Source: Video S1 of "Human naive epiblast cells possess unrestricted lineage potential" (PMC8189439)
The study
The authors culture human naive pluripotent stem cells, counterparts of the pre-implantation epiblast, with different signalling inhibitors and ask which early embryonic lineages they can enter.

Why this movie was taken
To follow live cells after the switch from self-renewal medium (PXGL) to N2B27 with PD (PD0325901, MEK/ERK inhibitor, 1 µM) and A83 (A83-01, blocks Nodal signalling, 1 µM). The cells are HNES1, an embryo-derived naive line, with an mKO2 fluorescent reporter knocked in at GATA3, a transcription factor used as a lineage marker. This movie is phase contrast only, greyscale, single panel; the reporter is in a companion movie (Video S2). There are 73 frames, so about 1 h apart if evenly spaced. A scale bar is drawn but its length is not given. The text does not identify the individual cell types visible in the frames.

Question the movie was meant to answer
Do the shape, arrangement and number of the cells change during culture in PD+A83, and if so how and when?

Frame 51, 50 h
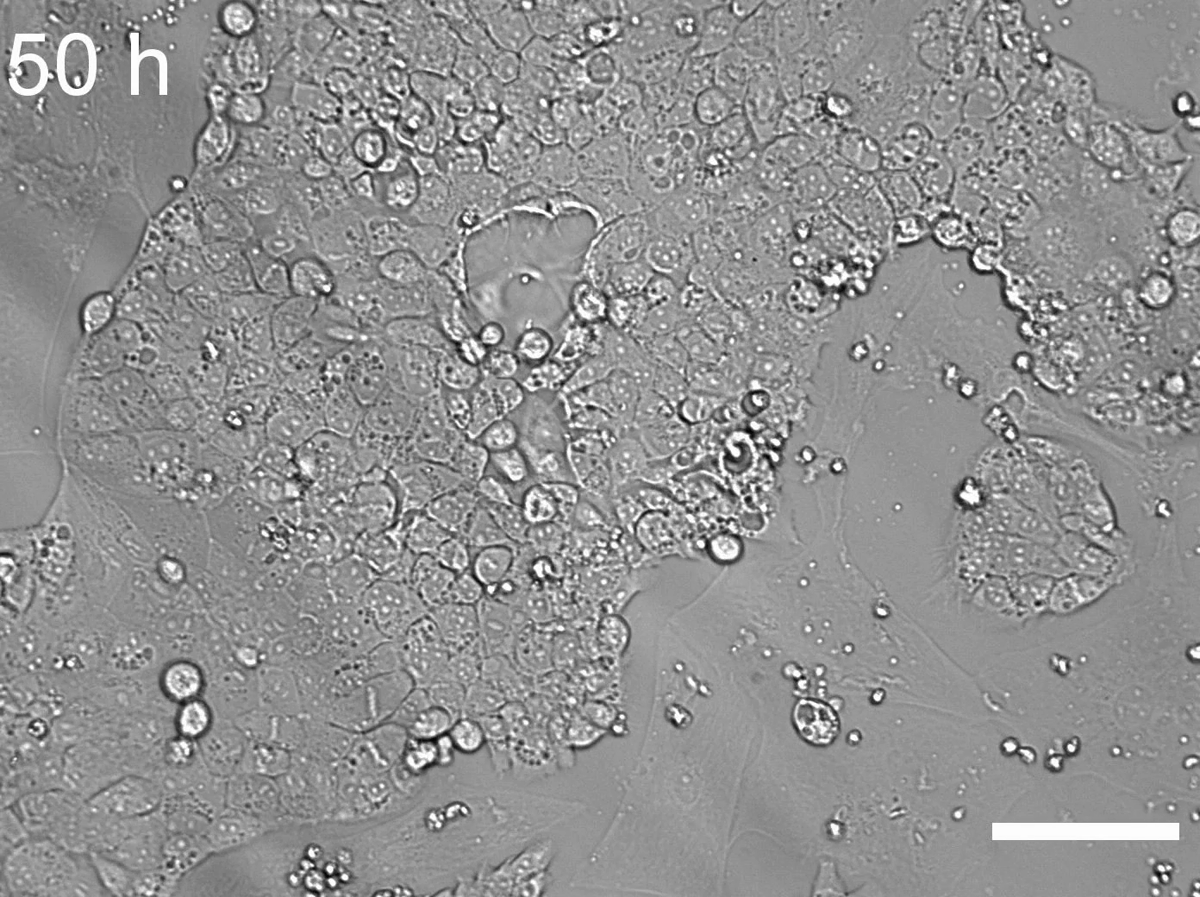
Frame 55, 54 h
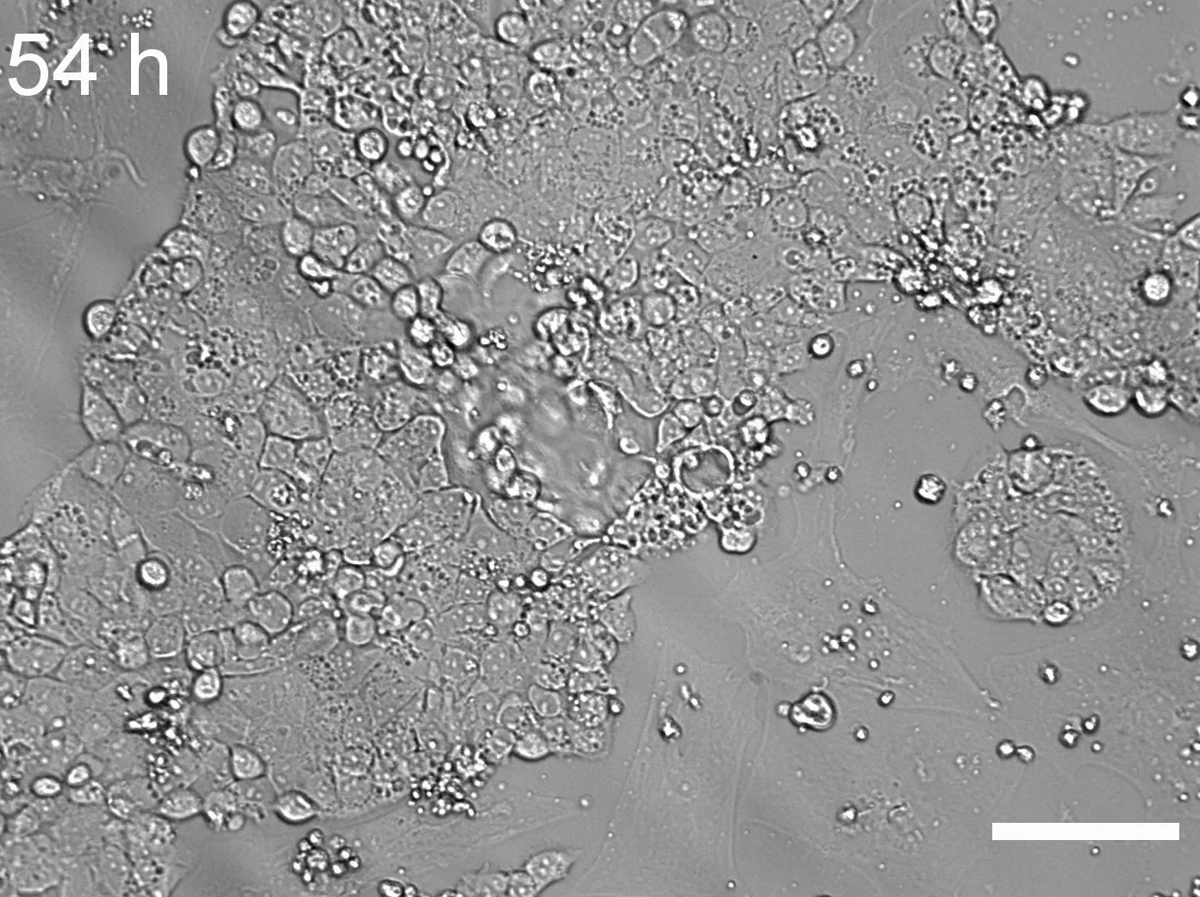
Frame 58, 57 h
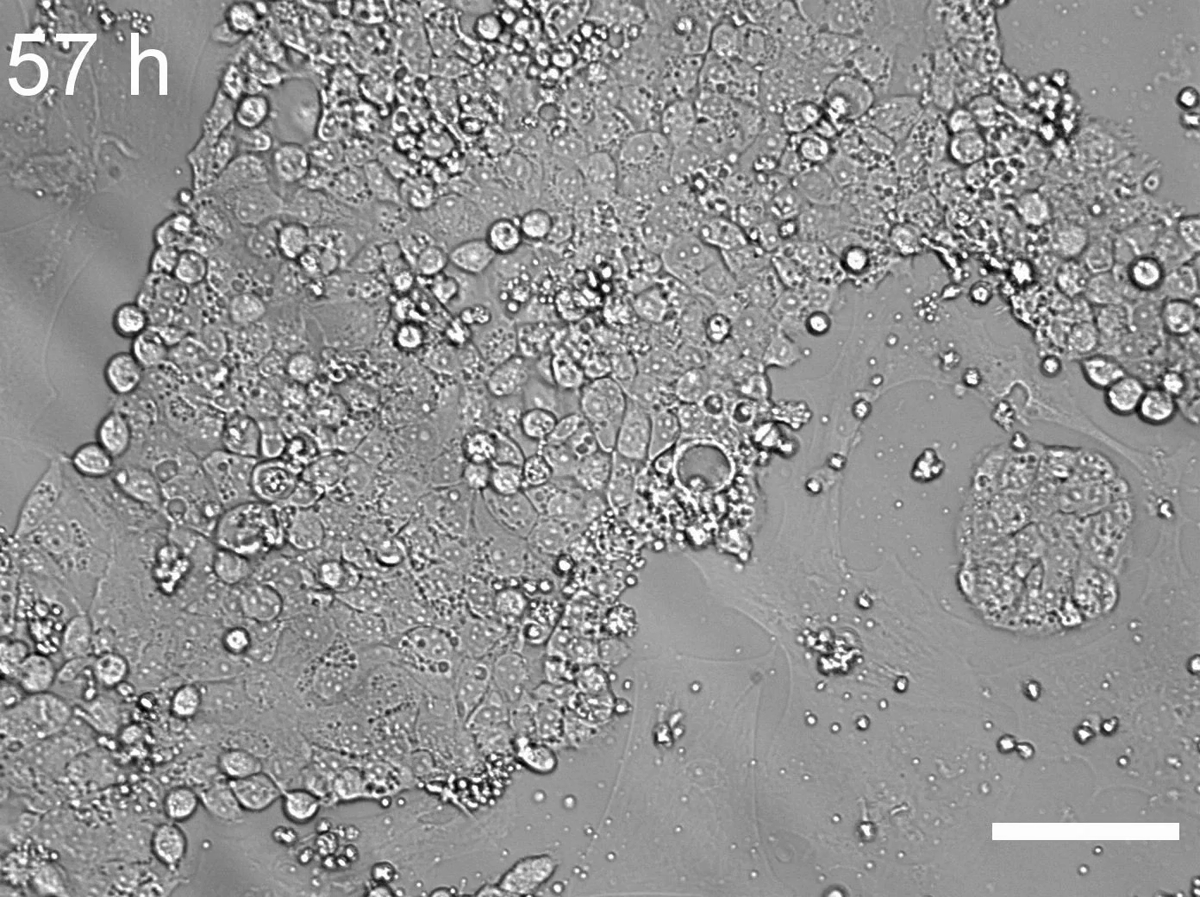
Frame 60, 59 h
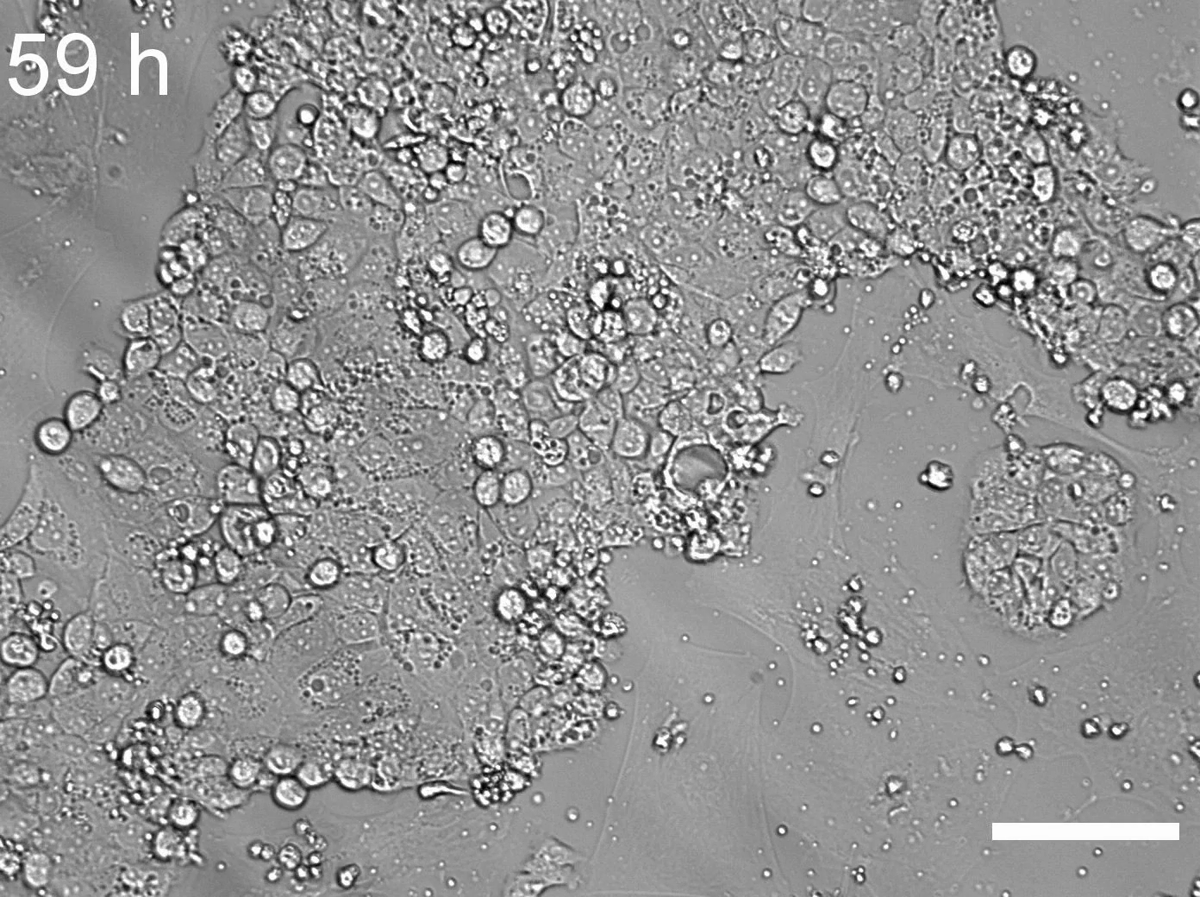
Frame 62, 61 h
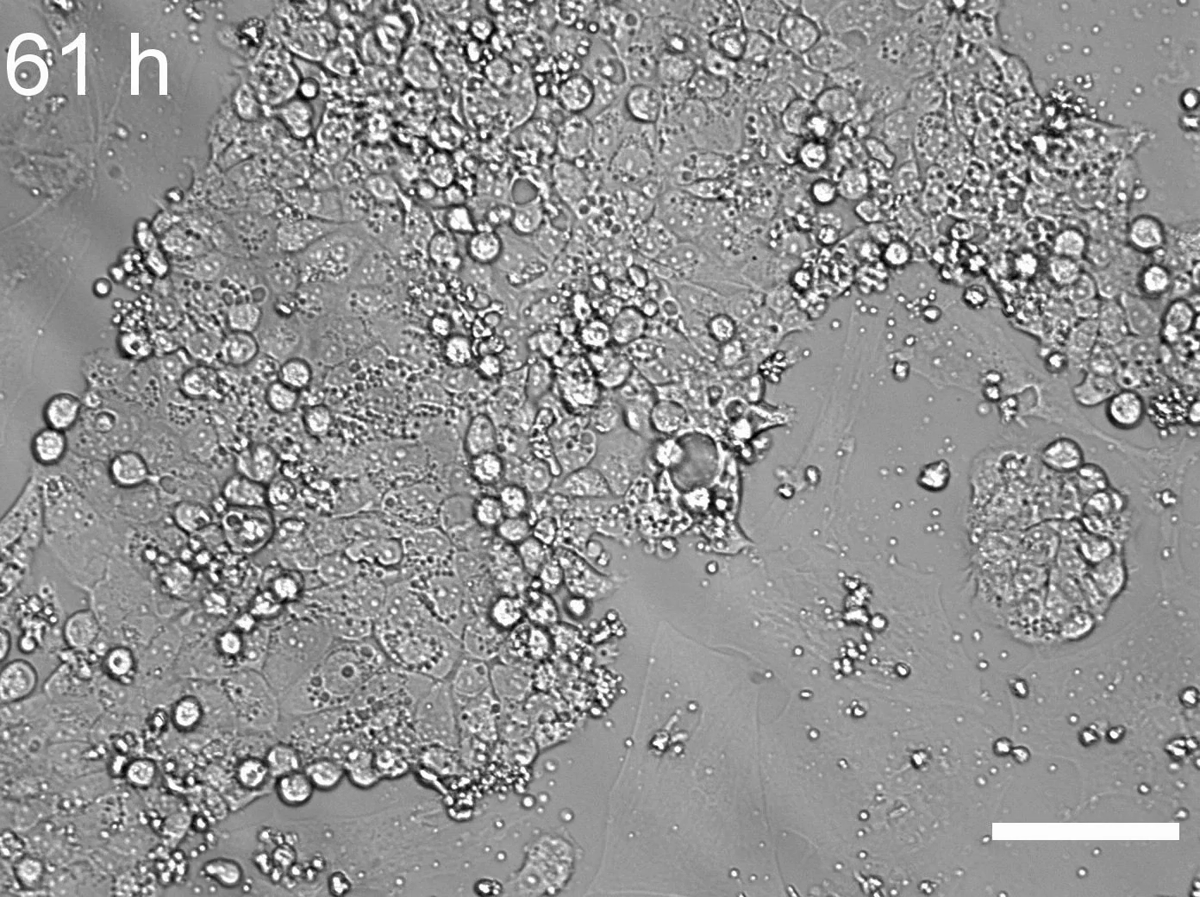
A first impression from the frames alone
Ring-walled cavity swells over hours, deforms reversibly and collapses within one hour. Frames: a small vacuole holding a body at 48-49 h becomes a ring-walled cavity by 50 h, enlarges to about 57 h, becomes less round at 59 h, is round again by 63-65 h and has lost its outline at 66 h. The notes report a GATA3-positive ring in the companion movie that vanishes in the same hour. Inference: a pressurised trophectoderm-like lumen that leaked is favoured. No re-expansion is seen to 72 h, unlike the repeated cycles known in blastocysts, so the wall may have lost its seal.

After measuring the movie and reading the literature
One small cavity swells, then vanishes within an hour
In a dish of human stem cells turning into the outer layer of the early embryo, one small round cavity doubled in width over 16 hours and then vanished between two hourly frames, as fluid-filled blisters in other cell sheets are known to do.

What cannot be settled comes first: there is no depth, membrane, junction or tracer image, and the recoil test was inconclusive. Pressure, seal, leak and cell number are therefore untested. The evidence is one cavity and one loss in one field.

Human naive stem cells in PD+A83 become trophectoderm-like, and trophectoderm is an epithelium that pumps fluid. One round cavity at the sheet margin was followed in 17 of 17 hourly frames. Its diameter rises from 15.4 um at 49 h to 27.3 um at 56 h, about 31 um at 60 h and 32.6 um at 65 h, taking the bar as 100 um. At 66 h the edge score, 17.8, is within the range of random sites (95th percentile 21.1). The reporter channel shows a GATA3-positive rim at the same hours and not at 66 h. Drift was half a pixel and sharpness did not fall. Flat cells then lie at the site and nothing refills in seven frames.

Two parts of the first account fail. Growth continues past 57 h, to the last frame before the loss. Reversible deformation at 59 h is not measured: circularity is 0.92 and aspect 1.03, and later elongation (1.10-1.12) is no greater than at 51 or 54 h.

The best reading, about 70%, is a small epithelial cyst or dome that filled and emptied. The rim has bright and dim parts, and the bright part compacts while dim wall still surrounds the hole, suggesting more than one cell. A larger clear region in the middle of the sheet also comes and goes, but its measured area is erratic, about 1,150-2,080 um2 at 49-52 h and 194 at 55 h, so it is only a weak second example. The chief rival, about 22%, is a giant vacuole or engulfed cell within one cell: at 49-50 h the ring hugs a bright body.

The source paper reports adherent cysts as evidence of function, with polarity staining. Its 60 h red still in Fig. S1K contains this ring, unmarked. I found no growth or collapse described there. Later work measures such cysts in HNES1. Spontaneous shrinkage is known in cultured domes and spontaneous collapse in human blastocysts. What remains new is an hourly record of one such event. Absence of refilling over six hours in a crowded, deteriorating sheet does not show that the wall lost its seal.

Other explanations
(a) Giant vacuole or cell-in-cell (entosis-like) vacuole inside one cell: about 22%. For: begins as a 15 um ring hugging a body, thin rim with one thick crescent like a signet-ring cell, among heavily vacuolated cells. Against: grows to 32.6 um and has separable bright and dim wall parts by 61-65 h. Not excluded.
(b) Gap in the sheet that closed: about 6%. Against: smooth bright-rimmed outline growing for 16 h, body kept inside, abrupt loss. 
(c) Focus, drift or splice artefact: about 2%; a check and both channels speak against it.
(d) A wall cell rounding up or dying and breaking the ring is a possible trigger within the main explanation: the bright cell compacts at 63-66 h, 1 event, cause untested.

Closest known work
PMC8189439 (source, opened): same cells, medium and kind of cyst, and this very ring in the Fig. S1K 60 h still; no swelling or collapse found.
PMC13287814 (opened, passages; nearest later paper): PDA83 and DMSO make fluid-filled GATA3-positive cysts in 2D, including HNES1, day-4 diameters measured (PDA83 n = 199 in HNES1), a cyst in live imaging, intracellular vacuoles feeding microlumens. No swell-and-collapse record in the passages read.
PMC10690596 (opened, passages): epithelial domes swell and shrink spontaneously; contraction attributed to local disruption of epithelial integrity, citing Latorre 2018 (not opened). Same behaviour, different epithelium.
PMC6993169 and PMC10546075 (opened, passages): human blastocysts collapse spontaneously, usually with re-expansion; pump or junction failure proposed.
PMC8787386 and PMC12081308 (opened, passages): blastocoel-like cavities, and trophectoderm induction; no cyst collapse returned.
Left as new: the hourly size record and abrupt loss of one cavity in this 2D culture.

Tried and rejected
Recoil test by optical flow: median radial motion -4.8 px at 65-66 h, +2.5 to +8.2 in three earlier intervals, +1.2 after; interquartile ranges (-23 to +5 at the loss) span zero, so no recoil is claimed. Central blister area: supports appearance and disappearance only loosely, with jumps between hours and between places; the earlier wording that it enlarges steadily from 43 to 54 h is withdrawn. Red-hole radius alone: locks to grid steps and wanders after the loss. Field-wide hole count: dominated by clock and cell gaps, so no incidence of cysts is given. Interior red is 12-43 above background and rises at 59-60 h while the hole is still clear in phase; blur or debris cannot be told from cells above it. Reporter kymograph: uneven wall, but blur and clipping prevent a cell count.

